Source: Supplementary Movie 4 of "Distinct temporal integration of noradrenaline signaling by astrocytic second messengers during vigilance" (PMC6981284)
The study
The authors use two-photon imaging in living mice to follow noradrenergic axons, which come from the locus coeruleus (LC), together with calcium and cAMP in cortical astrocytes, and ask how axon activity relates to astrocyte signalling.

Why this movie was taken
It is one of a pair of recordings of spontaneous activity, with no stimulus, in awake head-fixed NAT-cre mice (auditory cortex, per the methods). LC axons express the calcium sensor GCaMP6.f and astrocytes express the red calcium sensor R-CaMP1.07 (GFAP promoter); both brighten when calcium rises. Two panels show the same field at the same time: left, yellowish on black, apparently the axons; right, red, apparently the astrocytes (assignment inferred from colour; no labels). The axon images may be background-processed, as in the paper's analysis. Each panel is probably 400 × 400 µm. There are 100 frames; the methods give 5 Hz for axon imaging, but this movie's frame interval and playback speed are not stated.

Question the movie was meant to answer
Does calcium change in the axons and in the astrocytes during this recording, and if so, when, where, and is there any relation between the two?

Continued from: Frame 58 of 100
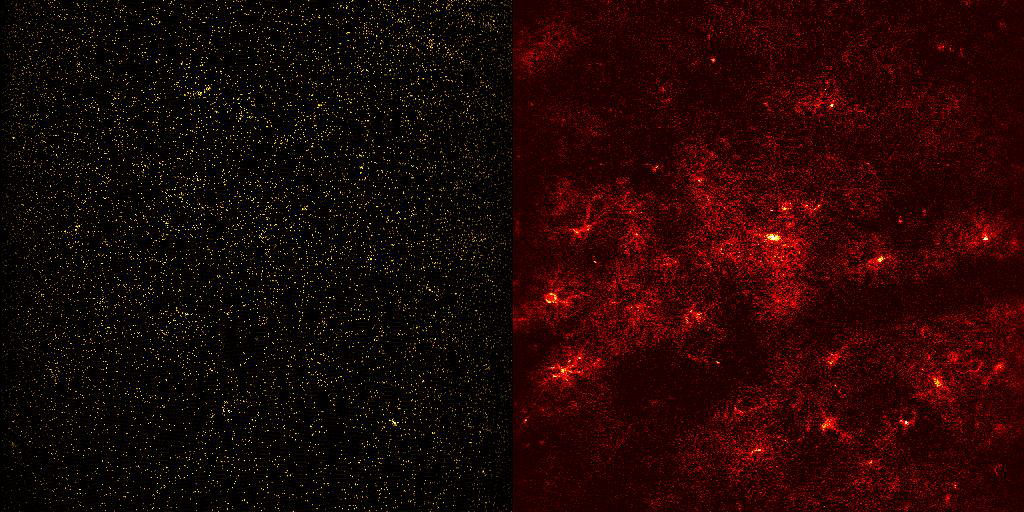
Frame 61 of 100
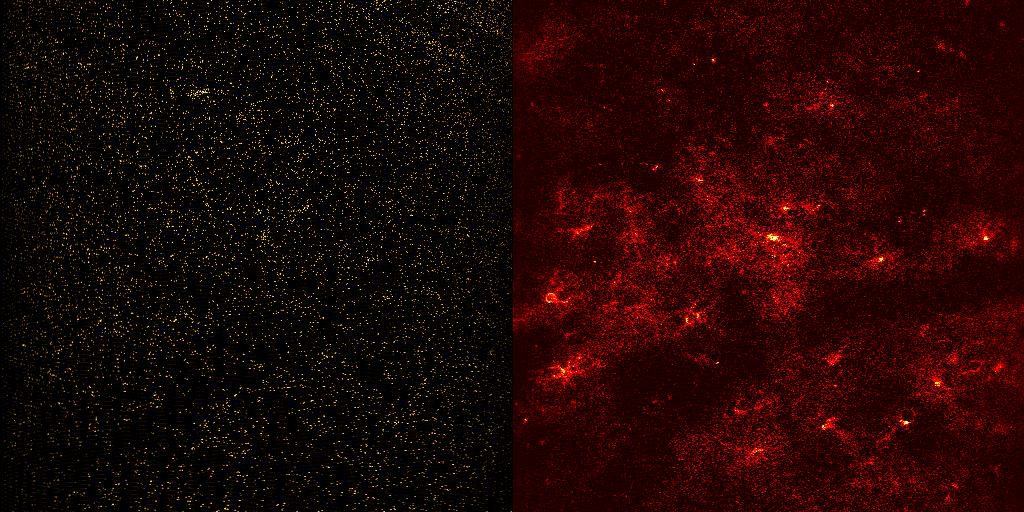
Astrocyte calcium is clearly declining over much of the field, and the LC axons have not started a new bout. By frame 61 about a quarter of the field-wide rise has been lost. R-CaMP1.07 has thinned in the diffuse band, in the central astrocyte's fine processes, across the dark band and in the first responder, as calcium removal exceeds store release. The central bright spot is smaller too. Late responders, the branched processes at the band's far end and the patch around the small ring-shaped structure, are only now at their maximum. The difference between cells in start time is carried through to the decline, so each territory seems to run its own slow transient. The field is steady, so focus does not account for a loss this broad and smooth.

In the axons, the short persistent GCaMP6.f segment flickers, and a faint oblique trace in a distant corner at frame 60 is weaker by frame 61. This is at most sparse local firing, without field-wide recruitment.

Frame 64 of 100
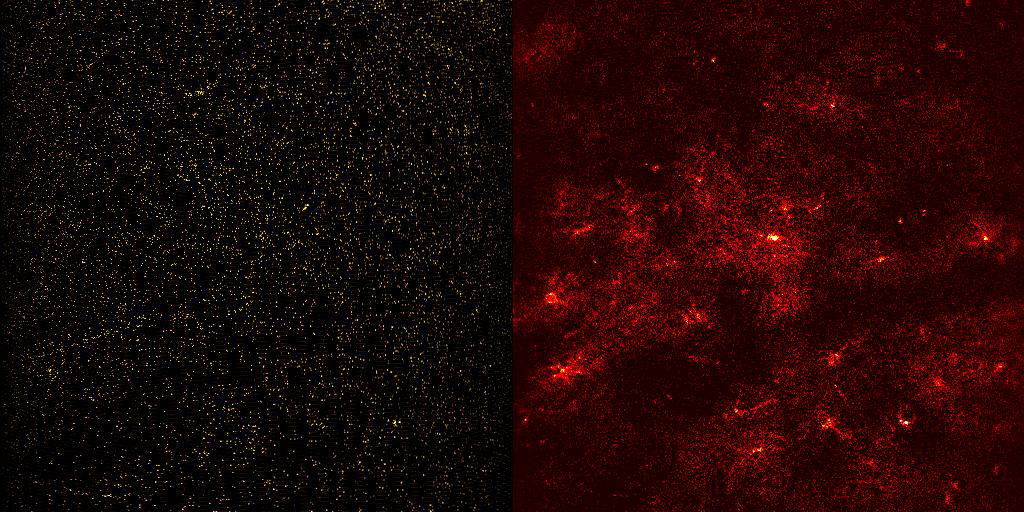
The astrocytes continue to clear calcium, with a little over a third of the field-wide rise now gone, and the LC axons remain near silence. R-CaMP1.07 falls further in the central astrocyte, the diffuse band and the first responder. Loss is fastest across the dark band, where the bright centre and the surrounding processes fade together from frame 61 to 64, so calcium is being removed from the soma or a main process as well as from fine branches. The territories that joined last, at the band's far end and around the ring-shaped structure, lose only slightly. Cell-by-cell timing of this kind fits differences in store release and pumping better than a uniform optical change.

In the axons, the faint oblique GCaMP6.f trace in the distant corner reappears at frame 62 and is almost gone by frame 64, and the short persistent segment weakens. This is at most sparse firing in one or two branches, and no astrocyte territory gains calcium after it so far.

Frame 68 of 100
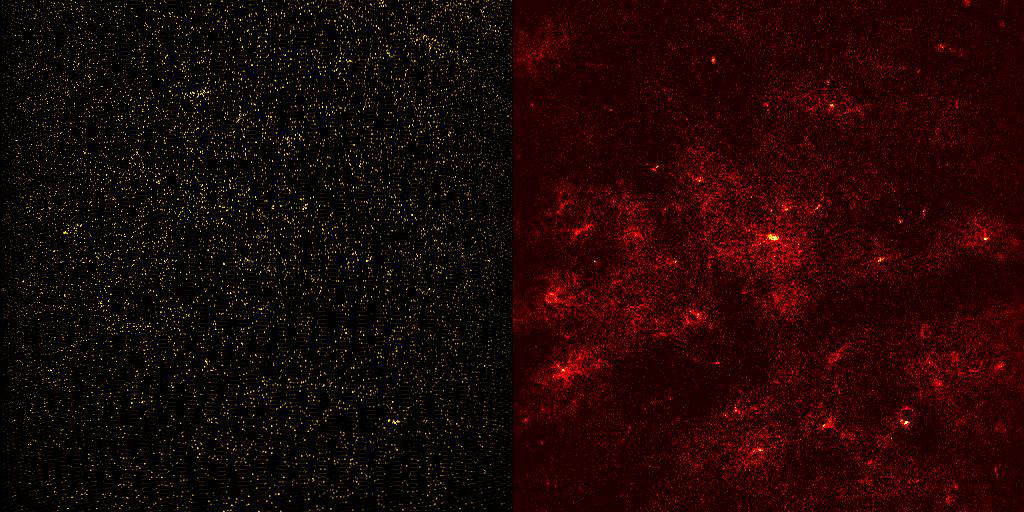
Astrocyte calcium has fallen by more than half from its peak, while the LC axons show no more than sparse, local activity. From frame 64 to 68, R-CaMP1.07 keeps thinning in the diffuse band, the central astrocyte's fine processes and the first responder, and drops most in the cell across the dark band. The late responders, including the branched processes at the band's far end and the patch with ring-shaped structures, have now begun to decline as well. Calcium removal therefore exceeds store release in nearly every territory. The central bright spot lasts longer than the fine processes around it, which may reflect slower clearance from a soma or thick process, or simply more sensor there.

In the axons, a short GCaMP6.f segment and the oblique corner trace remain faintly visible, without field-wide recruitment or any astrocyte gain. Several of the steadiest bright points in the axon panel coincide with bright astrocyte points, so these may be autofluorescence or signal bleed-through, and not every remnant need be axon calcium.

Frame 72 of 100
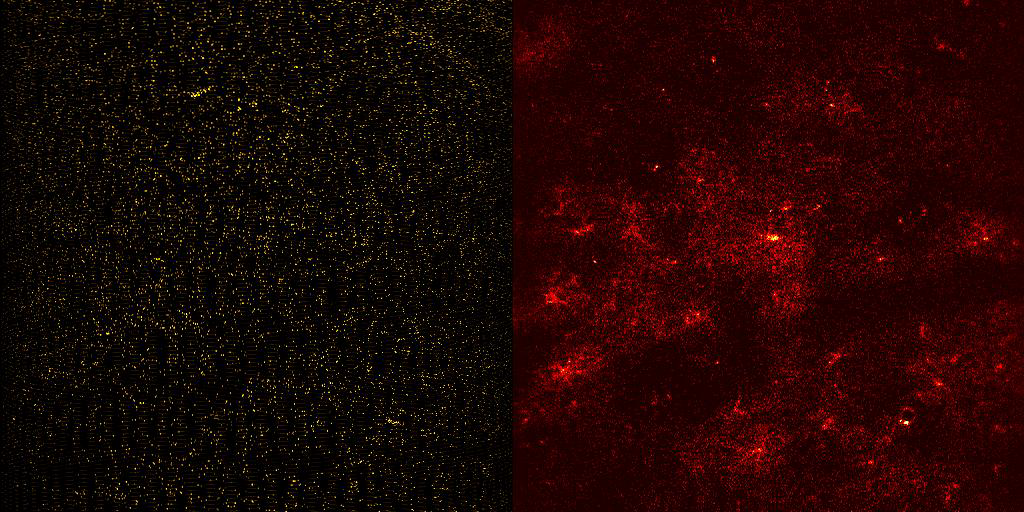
The decline in astrocyte calcium continues smoothly, leaving about a third of the field-wide rise, while the LC axons stay close to silent. R-CaMP1.07 thins through frames 69–72 in the central astrocyte's fine processes and in the diffuse band beside it. The first responder, once about 80% above its starting level, is down to under 30%, and the central cell and the cell across the dark band are a little lower still. The branched processes at the band's far end and the ring-bearing patch, which rose last, keep the most, at nearly half above their start. The order of recovery therefore broadly follows the order of recruitment. Loss is far slower than the drop in the axons after each bout, as expected if store release tapers while pumps work.

In the axons, the short GCaMP6.f segment fades at frame 71 and returns at frame 72 with a few beads beside it. That is flicker or sparse local firing, and no astrocyte territory has gained calcium with it.

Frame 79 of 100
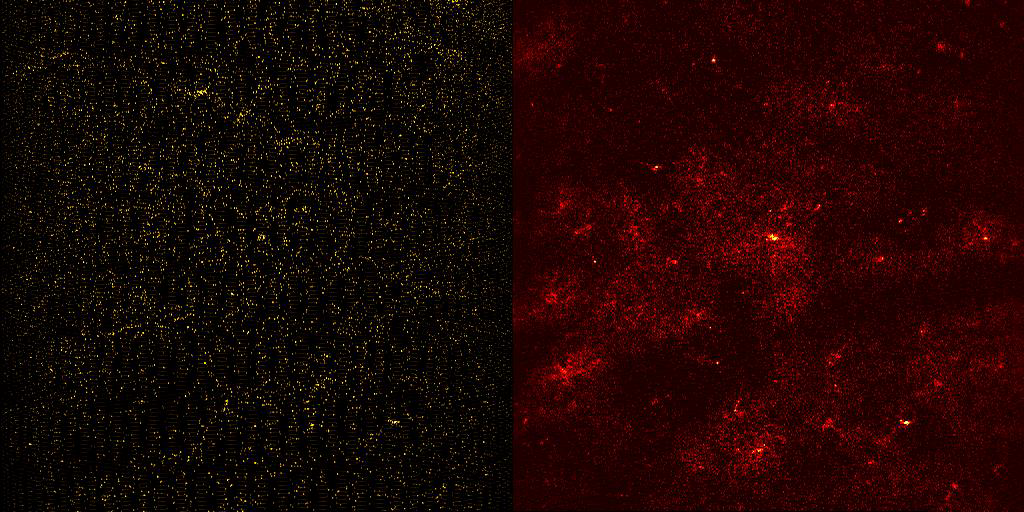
The astrocytes have cleared most of their extra calcium, and the LC axons show only faint local activity. By frame 79 less than a fifth of the field-wide rise remains. R-CaMP1.07 is within about 10% of its starting level in the central astrocyte and 13% across the dark band, where the bright centre has largely gone, and about 20% above it in the diffuse band and the first responder. The branched processes at the band's far end, among the last to rise, keep the most. The central astrocyte's bright spot persists, but it was present at the start, so it need not mean calcium is still raised there. The smooth fall fits pumping outpacing a store release that is running down.

In the axons, little more than a short GCaMP6.f segment flickers through frame 78. At frame 79, faint beaded traces appear in a few places, including a longer fibre toward the field edge. Axon calcium as a whole does not rise, so this is at most sparse firing in single branches and not a new field-wide bout.

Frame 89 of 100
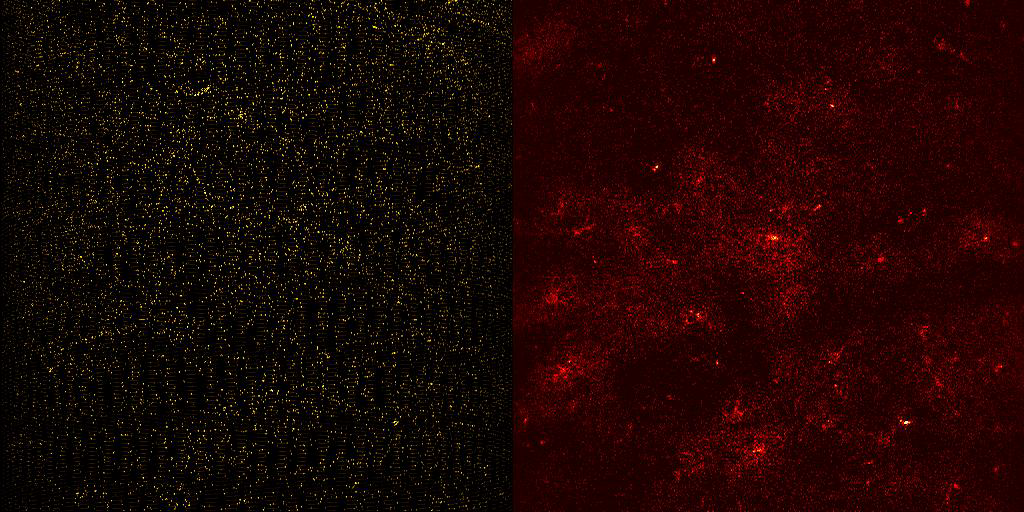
The astrocytes have almost returned to their starting calcium level, without a new LC axon bout. By frame 89 only about 5% of the field-wide rise remains. R-CaMP1.07 in the central astrocyte and the first responder is back at or within a few percent of the start, the diffuse band keeps about 10%, and the patch below the central cell and the branched processes at the band's far end about 20%. Such uneven recovery fits cell-by-cell removal by pumps better than uniform sensor bleaching. The fall has taken about as long as the rise, so store release probably tapered while uptake continued. The lower-edge astrocyte is now somewhat dimmer than at the start, which could be bleaching or a real fall in its resting calcium.

The faint axon traces of frame 79 mostly fade by frame 81. The short GCaMP6.f segment, the oblique corner trace and the longer fibre reappear only faintly, at most sparse firing. No astrocyte territory has gained calcium since.

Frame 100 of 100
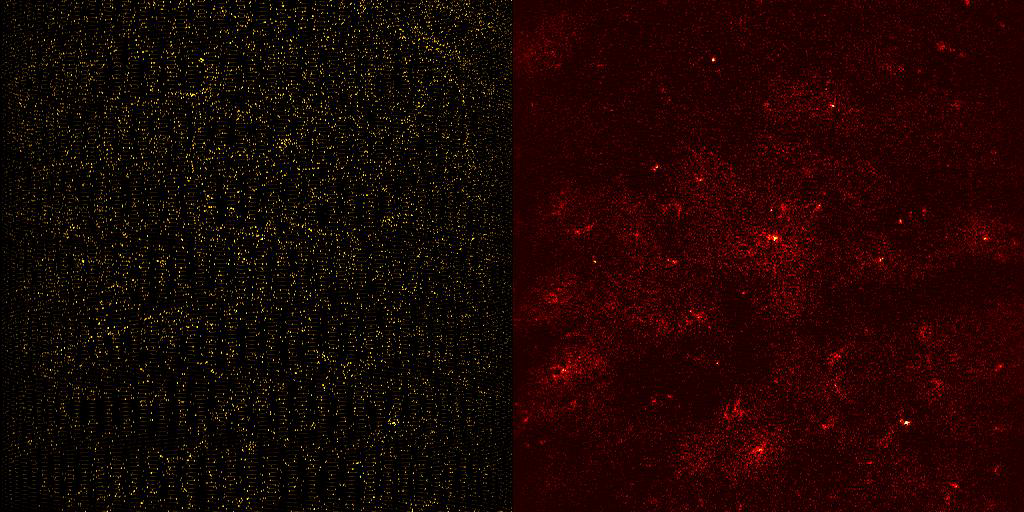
The astrocytes have recovered by the end of the recording, while a few LC axon branches fire sparsely. From frame 89 to 100, R-CaMP1.07 settles to its starting level in the diffuse band, the first responder and the cell across the dark band; only the patch below the central cell and the branched processes at the band's far end remain slightly raised. The central and lower-edge astrocytes end about a tenth below their start, perhaps through bleaching. In the axons, the longer fibre is beaded with GCaMP6.f at frames 91–97, and a short segment near the centre appears at frames 91 and 96. Both are faint by frame 100, with no field-wide recruitment and no astrocyte gain.

Across the movie, three axon bouts occurred within about 25 frames. A broad, slower astrocyte transient began around the second, peaked about 20 frames after the third and then ran back to baseline without further axon bouts. That order fits noradrenaline accumulating over repeated bouts and acting through Gq and IP3, but one such sequence cannot exclude shared arousal, movement or local neuronal activity.

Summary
Locus coeruleus axons branch through the cortex and release noradrenaline largely into the extracellular space; α1 receptors on astrocytes couple it to Gq and store calcium release [PMC7947346]. Here GCaMP6.f brightens in many axon branches together three times: at frames 11–17, more weakly at frames 22–24, and at frames 31–34. Each onset takes a frame or two, as expected when spikes open calcium channels, and axon calcium does not fully return to its starting level between bouts.

Astrocyte calcium makes one slow transient. R-CaMP1.07 begins to rise in a cell near the field edge at about frames 16–20 and in the central astrocyte at about frames 20–24. It climbs steadily, covers about two-thirds of the field, and peaks at about frame 54 with no real plateau. Half of the rise is reached at frame 40 and half is lost by frame 66–67. Calcium is almost back by frame 89 and fully back for the field as a whole by frame 100. Slow store release and gradual pumping would explain this. Sensor expression cannot, and focus cannot either, because the field lies still from frame 46 through the peak and decline. Real time is unknown because the frame interval is not given.

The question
Yes, calcium changes in both cell types, and the movie answers their relation partly. A series of three axon bouts in about 25 frames precedes and overlaps the start of the astrocyte rise, which then continues for some 20 frames after the last bout. A companion recording of the same field supports a link to the pattern of firing: three axon bouts of similar strength, about 30 frames apart, are followed only by weak local astrocyte rises and no field-wide transient. Weak axon activity here at frames 45–46, 79 and 91–97 likewise has no visible sequel. The comparison fits astrocytes needing closely repeated bouts rather than one strong one. Cause is not shown, because noradrenaline is not measured and no receptor is blocked. In this recording alone, the field also shifts by several pixels from about frame 13 to 45, so the mouse was probably moving, and arousal or local neuronal activity could have driven both signals.

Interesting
First, repeated bouts precede a broad astrocyte transient and isolated bouts do not. Noradrenaline or IP3 may accumulate toward a threshold, or early bouts may prime the cells; in other work, background noradrenaline primes astrocyte calcium responses through β receptors and cAMP [PMC7947346]. I am moderately confident of the contrast but not of its cause, with one recording of each kind. Optogenetic bouts at fixed strength and varied spacing, with a noradrenaline sensor and α1 blockade, would test this.

Second, astrocytes joined and recovered in sequence. The edge cell was half-risen by about frame 29, the central cell by frame 33, the diffuse band by frame 39, and the last branched territories by about frame 48; these last also declined latest. This could reflect receptor density, store content, distance from active varicosities or slow spread between cells. I am confident of the differences, not their cause. Repeated bouts mapped against axon positions would show whether the order is fixed.

Third, the lower-edge astrocyte is among the brightest at the start, yet its core barely responds while nearby fine processes rise clearly, and the core ends dimmer. Its soma may have begun with raised calcium and little left to release, or simply express more sensor and bleach. Confidence is low. A calcium-insensitive marker in the same cells would separate these.

